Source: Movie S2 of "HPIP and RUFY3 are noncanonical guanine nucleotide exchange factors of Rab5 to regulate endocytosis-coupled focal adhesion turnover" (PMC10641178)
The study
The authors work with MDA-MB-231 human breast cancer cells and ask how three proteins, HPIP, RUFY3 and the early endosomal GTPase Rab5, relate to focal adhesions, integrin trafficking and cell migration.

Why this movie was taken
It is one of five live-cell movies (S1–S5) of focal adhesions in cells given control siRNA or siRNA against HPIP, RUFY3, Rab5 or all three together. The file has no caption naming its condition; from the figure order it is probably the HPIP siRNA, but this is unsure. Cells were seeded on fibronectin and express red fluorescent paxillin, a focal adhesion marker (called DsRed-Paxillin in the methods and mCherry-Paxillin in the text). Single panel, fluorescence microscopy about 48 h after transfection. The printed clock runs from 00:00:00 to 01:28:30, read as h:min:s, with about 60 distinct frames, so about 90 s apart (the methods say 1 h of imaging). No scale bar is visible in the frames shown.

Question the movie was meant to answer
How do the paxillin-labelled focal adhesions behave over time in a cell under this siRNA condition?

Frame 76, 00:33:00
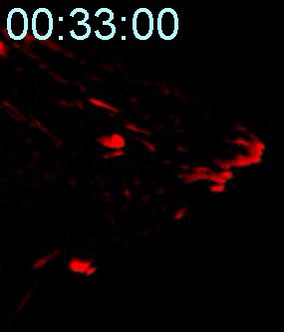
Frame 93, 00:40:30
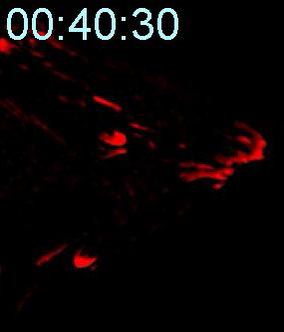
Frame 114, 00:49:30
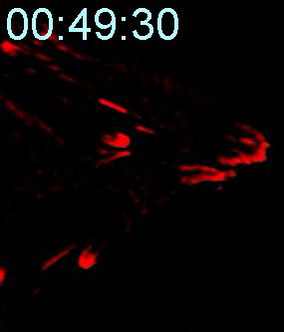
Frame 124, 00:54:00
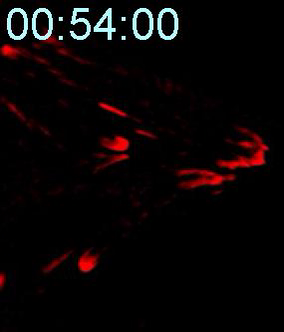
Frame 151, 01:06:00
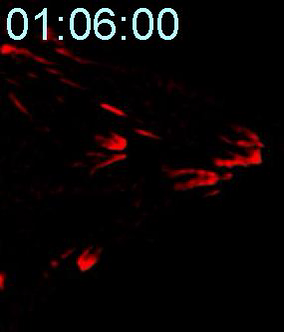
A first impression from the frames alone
Several separate plaques appear to split in the same order: inward side first, outer end last. Seen: the apical lower lobe frays inward by 33 min, is a horseshoe closed at its outer end at about 49.5-66 min, and has two nearly separate prongs by 78 min. The upper lobe loses its curved outer rim last. The rounded plaque and lower-margin plaque reach the open-claw stage with a smooth convex outer end but do not finish splitting, and the ledge forks inward from a joined outer vertex. The notes describe each split but not this shared polarity. Established: tension and actin attachment organise adhesions along bundles, and superresolution work has shown focal adhesions built of parallel linear subunits. Inference: the actin-facing side may be sorted into strips first while the outer end acts as a common cap, so large adhesions would come apart by directional unzipping, not by uniform erosion.

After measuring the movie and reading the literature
Forked adhesions: inward growth more likely than unzipping
In one cell, some large cell-to-surface anchor patches become claws open toward the cell interior, but only one of the five patches followed could be watched going through the claimed inside-first, outside-last splitting, and in three of five, fingers lengthening inward explain at least part of the shape.

The tests that would settle this cannot be run here: there is no actin channel, no unsaturated image, and only one cell per condition. The claimed order was also contradicted in one of five structures.

What is seen: some large paxillin plaques in this cell become claws open toward the cell interior. The apical lower lobe is a fork by about 40 min, joined at its outer end to 66 min, and nearly divided by 78 min. The upper lobe keeps its outer rim to about 70 min. The shapes are real and outlast blur or repeated frames.

The shared order is weaker. Inner side first and outer end last was watched throughout in one of five structures, the lower lobe. The upper lobe also parts last outside, but its inward gaps were present near time zero. The ledge has a weak inner lead, and the rounded plaque never finishes. The lower-margin plaque starts with a notch on its outer edge and later loses an outer-flank piece; its convex claw appears only after 42 min.

Inward lengthening was measured in three of five structures. From 30 to 88 min the lower lobe's inner tip moves 23 pixels inward, while its clear cleft mostly ends near x=197-205 and signal is about flat. The rounded plaque's inner edge advances 13 pixels with a steady outer edge, and the ledge brightens. This fits growth from an anchored outer end, as described in PMC12642665. Growth along diverging actin bundles is inference.

Several results go against my reading. The rounded and lower-margin plaques lose signal. The lower-lobe cleft jumps outward at some times and opens outward after 75 min. Its outer material shifts inward. Inward notches are deeper than outward ones in all five movies.

None of four other movies shows the order as a rule. An S1 chevron forms by joining; S3 has notches on all sides; S4 opens an internal hole; S5 has few notches. Near-clipped cores could hide pre-existing strips.

The paper plots disassembly rates, not splitting, in what was read. Figure 6A shows this cell as siHERURA and Movie S3's cell as siHPIP. The images of Figure S3 were not seen. I recall a report of longitudinal adhesion splitting but could not find it. Judgement: inward growth about 60%, hidden strips about 20%, directional unzipping about 15%.

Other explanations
(1) Directional unzipping toward an outer cap. For: full order in 1 of 5, late outer break in 2 of 5, weak inner lead in the ledge, deeper inward notches in 5 of 5 movies. Against: outer notch first in 1 of 5, signal flat or rising in both apical lobes and the ledge, inner tip and mouth move more than the cleft end for most of the fork's life, outer breakage and holes in other movies. About 15%.
(2) Display clipping hides pre-existing strips, revealed as signal falls. For: near-clipped rounded and lower-margin cores with falling signal; upper-lobe gaps present at time 0. Against: lower lobe peaks at 208-245 and its inner tip moves. About 20%; may add to the compact plaques in any case.
(3) Drift, focus or codec artefact. Against: estimated shifts are smaller than the changes, which last tens of minutes and differ between plaques. Under 5%.

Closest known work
Nearest opened: PMC12642665 (passages), adhesions held at the distal end and growing at the proximal end. Same: inward lengthening with an anchored outer end. Differs: no forks or splitting in the passages returned. PMC7841166 (passages): adhesion heads and tails differ in composition, paxillin protruding at the edge-facing head. Same: polarity along the adhesion. Differs: no splitting in the passages returned. PMC12718634 (abstract only): enlarged mature adhesions on CYRI-B loss; no forks in the abstract. From memory, not found: longitudinal splitting of adhesions into fixed-width units (Young and Higgs, 2018), probably closest of all; an untested lead. Left as possibly new: only late parting at the outer joint in two lobes of one cell.

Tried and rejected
Notch-polarity counts in five movies: main leans inward (87 inward, 54 outward, 72 lateral), with the inward direction set from one hand-picked point per cell and repeated frames, so no significance test. The rounded-plaque valley kymograph was uninformative because of clipping. The first lower-lobe cleft trace was noisy and was repeated on a time-median movie; the repeat still jumps to 208-214. The fixed-box outer end of the lower lobe was unusable because the box includes part of the upper lobe. Not run: actin, unsaturated imaging, bleach correction, viewing the Figure S3 images.

